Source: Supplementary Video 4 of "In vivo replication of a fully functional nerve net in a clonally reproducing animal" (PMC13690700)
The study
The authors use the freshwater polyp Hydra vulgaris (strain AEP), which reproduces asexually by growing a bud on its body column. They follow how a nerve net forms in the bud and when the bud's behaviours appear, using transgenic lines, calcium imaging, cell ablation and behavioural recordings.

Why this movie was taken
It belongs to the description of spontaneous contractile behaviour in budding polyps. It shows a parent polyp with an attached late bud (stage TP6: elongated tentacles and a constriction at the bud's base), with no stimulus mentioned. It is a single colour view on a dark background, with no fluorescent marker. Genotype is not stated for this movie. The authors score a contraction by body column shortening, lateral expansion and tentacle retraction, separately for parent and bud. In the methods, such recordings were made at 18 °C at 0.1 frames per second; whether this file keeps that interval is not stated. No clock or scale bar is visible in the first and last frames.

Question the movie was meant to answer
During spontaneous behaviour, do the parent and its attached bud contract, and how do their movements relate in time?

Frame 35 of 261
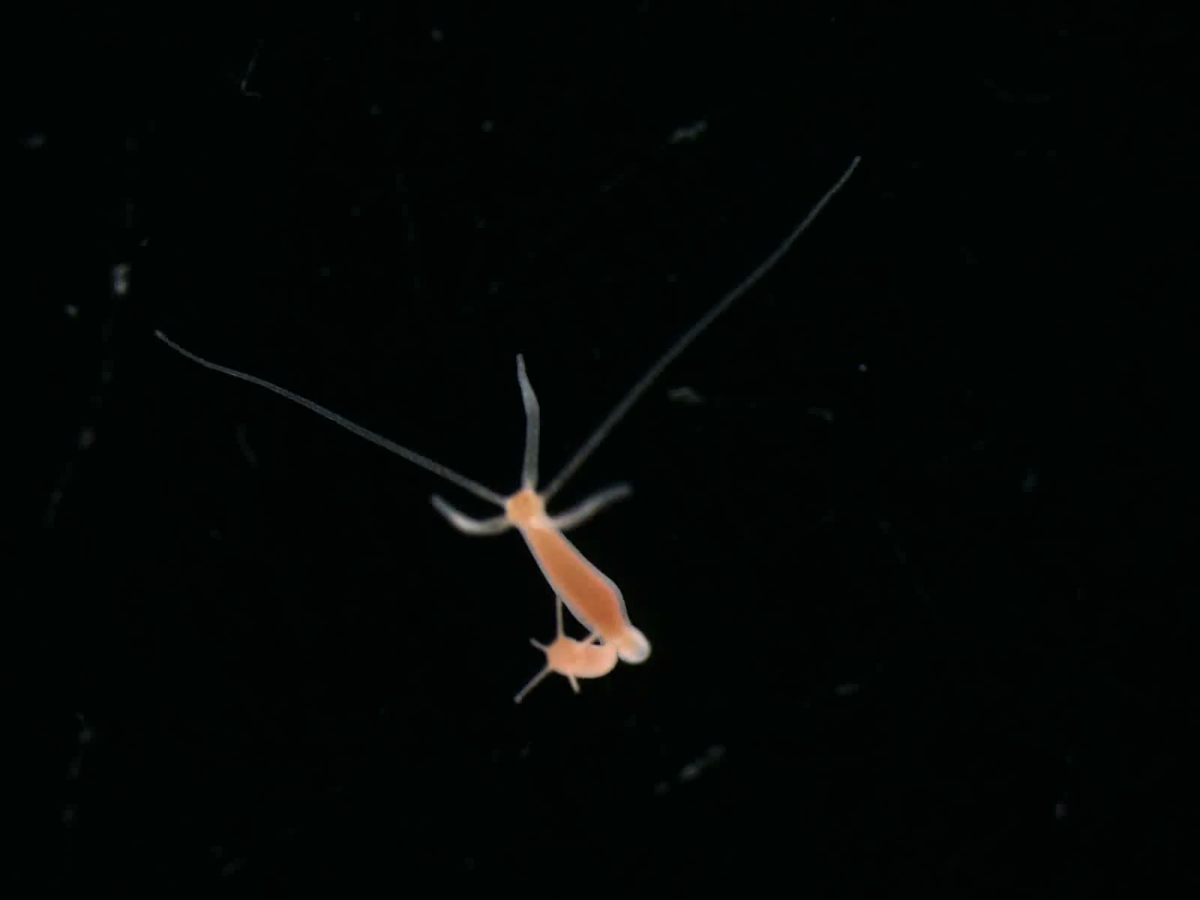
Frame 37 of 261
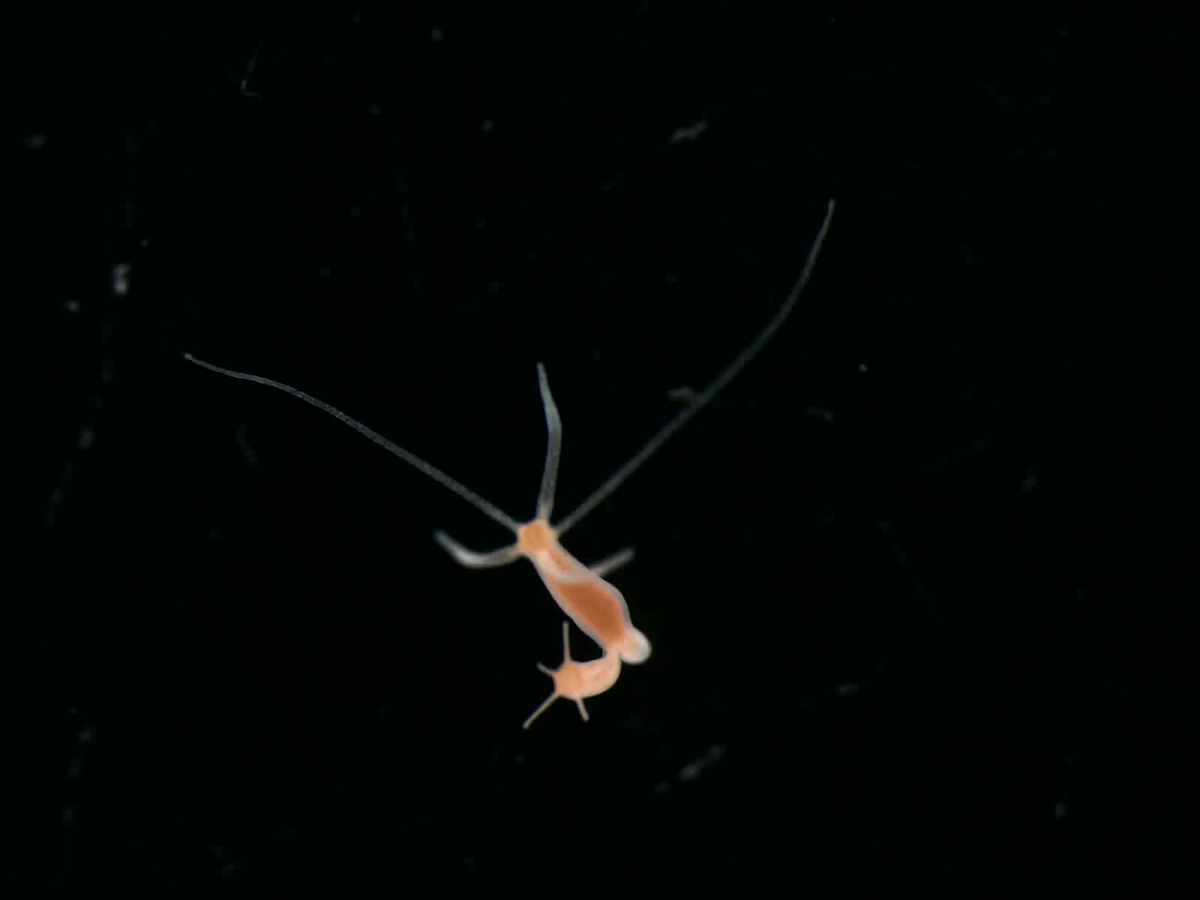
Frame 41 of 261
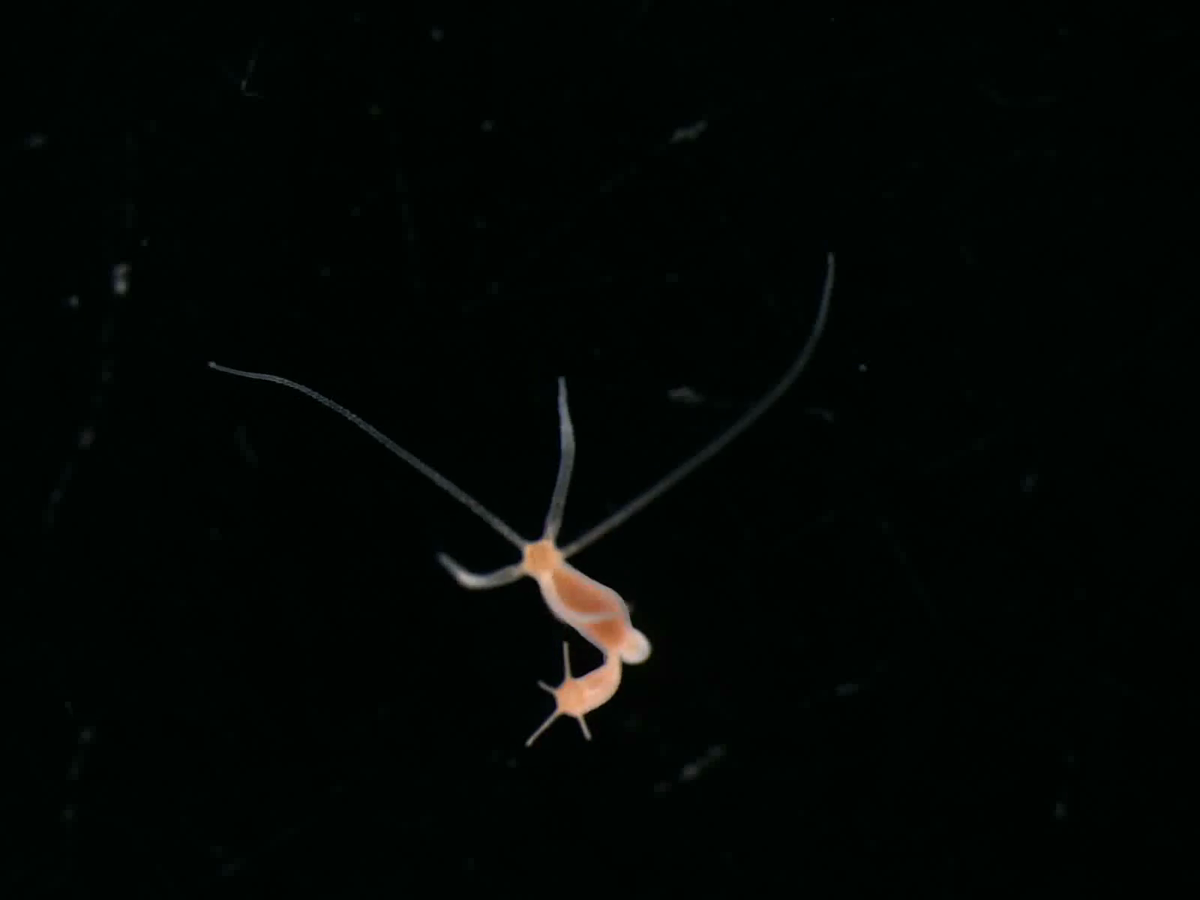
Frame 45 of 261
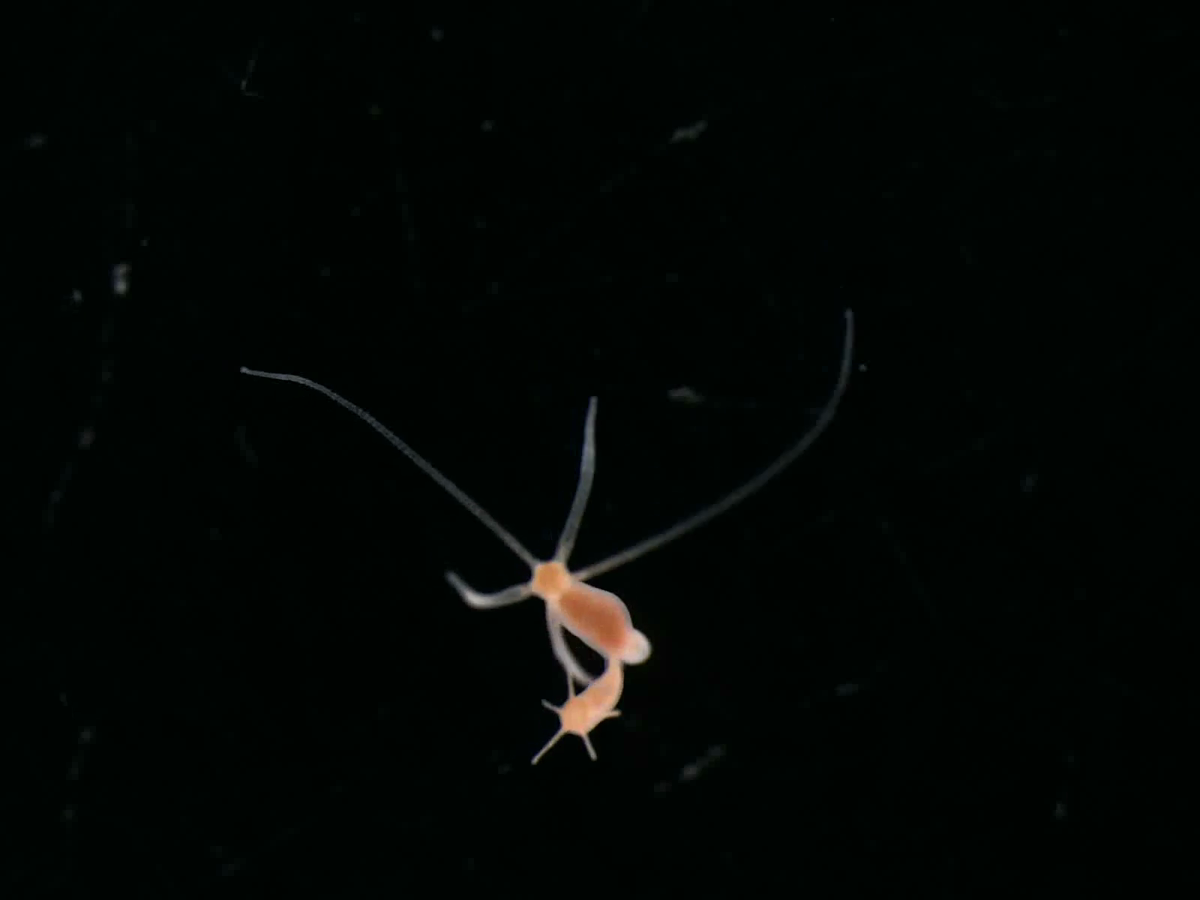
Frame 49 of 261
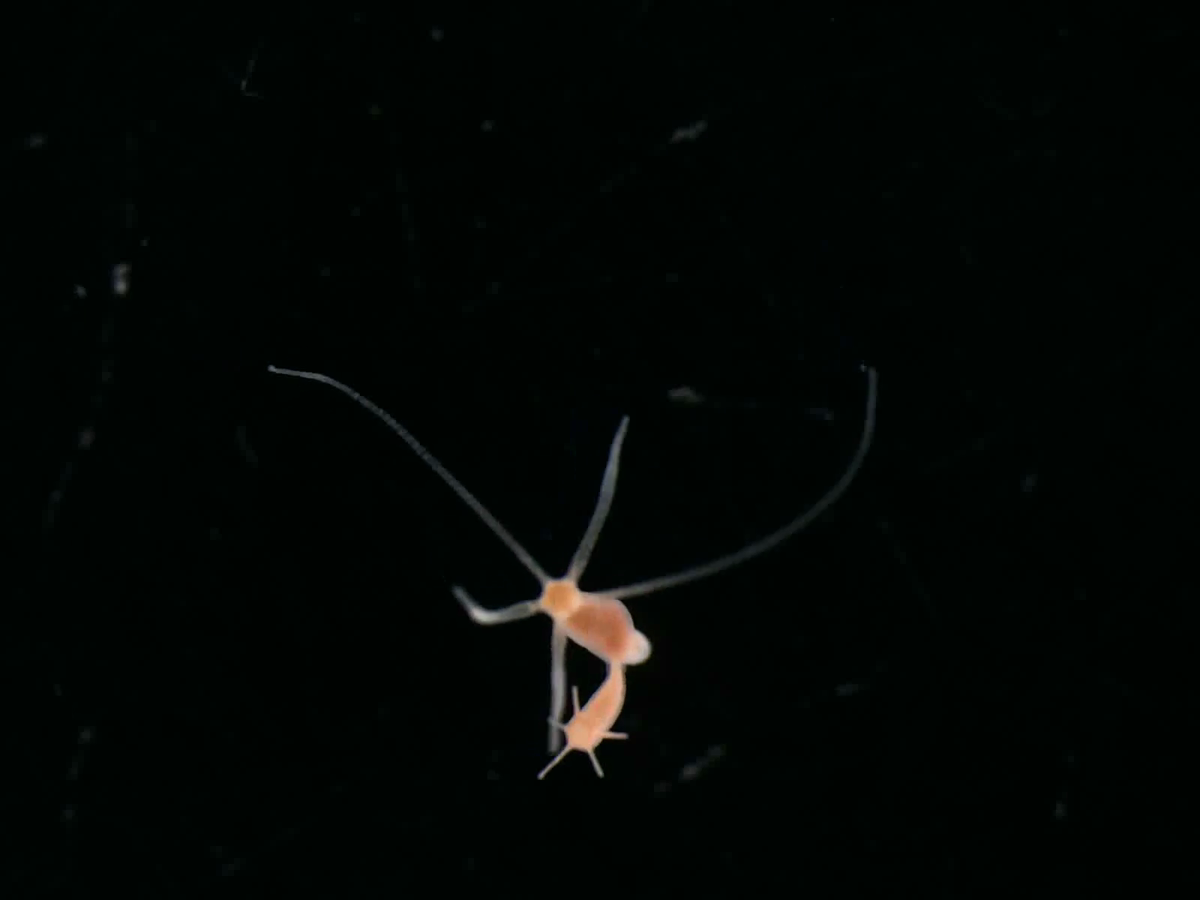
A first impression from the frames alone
The bud lengthens and slims while the parent contracts. Seen: the bud is short and plump at frame 7 and curved at 35. It then straightens, becomes about a third or more longer by eye, and tapers by 80, while the parent shortens into a sac. It holds that slender shape with tentacles out until at least 176. Established: the two share continuous epithelial layers and, until late budding, a gut cavity, so co-contraction or passive inflation would be the simple expectations. Inference: inflation by parental gut fluid alone should widen the bud, yet it gets no wider. Relaxation of the bud's lengthwise muscle, or active circular squeezing, therefore fits better than pure filling. The bud may have begun partly contracted and released as the parent fired. Unbending accounts for some of the gain.

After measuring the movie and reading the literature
Attached bud stretches out while its parent contracts
In the one event filmed, while a Hydra parent shrank into a ball, the bud still joined to it straightened, grew longer and became slightly thinner at roughly constant volume, which looks more like ordinary re-extension than being pumped up by the parent, although its cause was not tested.

In one filmed event, a Hydra parent shrinks from a long column to a ball while its late bud, still joined at a thin neck, ends up long and straight. The first reader said that the bud lengthens and slims. That is seen, in 1 of 1 parental contraction. Its cause is untested: there is no muscle imaging, gut dye, second camera angle or repeat event.

The bud measures about 84 px at the start, looks shortest (65-69 px) at frames 36-38 as it swings off the parent, then reaches about 114 px by frame 64 and stays there. Measured in every distinct frame, its reach rose in 19 of 21 steps from 38 to 64, then was flat to 160. Width fell from about 35 to 30 px. Before frame 36 the neck is hidden and the bud rolls, and visible volume is up to a quarter lower, so the net gain since frame 1 may be only 15-40%.

Volume is the useful test. Between 38 and 80 it goes from 68+-8 to 78+-6 thousand cubic pixels while length rises by about two thirds. The bud mostly changes shape, as a muscular tube does when it extends. This speaks against filling by parental gut fluid as the main cause, but does not exclude some: cruder indices rose 30%, and in Video 3 the same volume method drifts about 25% through a bud contraction.

Timing speaks against a strict link. The parent loses more than half its length by frame 36 with no bud lengthening. While the parent re-extends at 160-208, the bud tip stays put, though its neck is covered. In Video 3, one bud that contracted alone re-extends from 88 to 102 px beside a parent of steady length. Extension therefore does not need a contracting parent.

The best reading is ordinary re-extension of a partly shortened bud. That it is muscular, and by which layer, is inference. Free Hydra are known to contract and slowly re-extend, and two muscle layers are linked to contraction and elongation.

The paper already classes this as a parental contraction without bud participation and plots such events in Fig. S7A. The text read does not report bud lengthening. Fig. 4 is not supplied and could not be viewed. What remains new is a small measured detail from one event; a reciprocal reflex is possible but unlikely.

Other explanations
1. Foreshortening and unfolding as the whole cause (about 17%; a likely contributor). For: the neck is hidden before frame 36, the bud rolls, and visible volume in frames 1-30 is 53-66k against about 75k later. Against: tilt does not narrow a cylinder, yet width fell; from 38 to 64 apparent volume changed about 10% while length rose about 65%.

2. Inflation by parental gut fluid (about 10%). For: a 10-15% volume rise is within error, and the volume method is loose. Against: the bud narrows, and it does not lengthen while the parent loses its first half of length. Whether the gut connection was open is not visible.

3. A reciprocal command linking parent contraction to bud extension (about 8%). For: overlap at 38-64. Against: late onset; bud re-extension without it in Video 3; bud tip not drawn back while the parent re-extends at 160-208, although the neck is hidden then.

4. Passive pull or push at the neck or by contact with the parent (contributor, not excluded). The bud's free end is not visibly held, which argues against stretching.

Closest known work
Nearest: PMC13690700 (source, opened): same event class, parent contracts and bud does not. What is left as new is only that the bud measurably lengthens and narrows during 1 such event.

PMC10396340 (opened by passages): adult Hydra contract in steps and slowly re-extend, often in a random direction. Same re-extension and swing; no parent-bud comparison found.

PMC7452734 (opened by passages): two muscle layers and separate circuits for contraction and elongation; not parent-bud pairs.

PMC3882753 (opened by passages): innexin-2 neurons in the peduncle of adults and late buds, not earlier buds; no bud elongation found.

PMC4659590 (abstract in search only): gastrovascular flow in a colonial hydroid, background for inflation.

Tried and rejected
Measurements against my reading: visible volume in frames 1-30 is up to a quarter lower than later, so part of the early gain is hidden or tilted bud. Two cruder indices, length x width squared and area x inscribed width, rose about 30% from 38 to 80; they ignore taper and were replaced by slice sums. In Video 3 slice-summed volume rose about 25% (92 to 115k) in contraction, so the method cannot exclude moderate fluid movement. The mid-column width change is about 5 px with errors of 1-2 px.

Failed: automatic normals on frames 1-30, where the bud overlaps the parent (hand outlines used instead); frame-35 width of 42 px (artefact); two Video 3 segmentations, replaced in 11 of 12 frames. Bud length after about frame 176 is not measurable because the parent covers the neck, then the bud. Cross-correlation was not attempted with one event. Searches found no direct precedent in titles or abstracts.

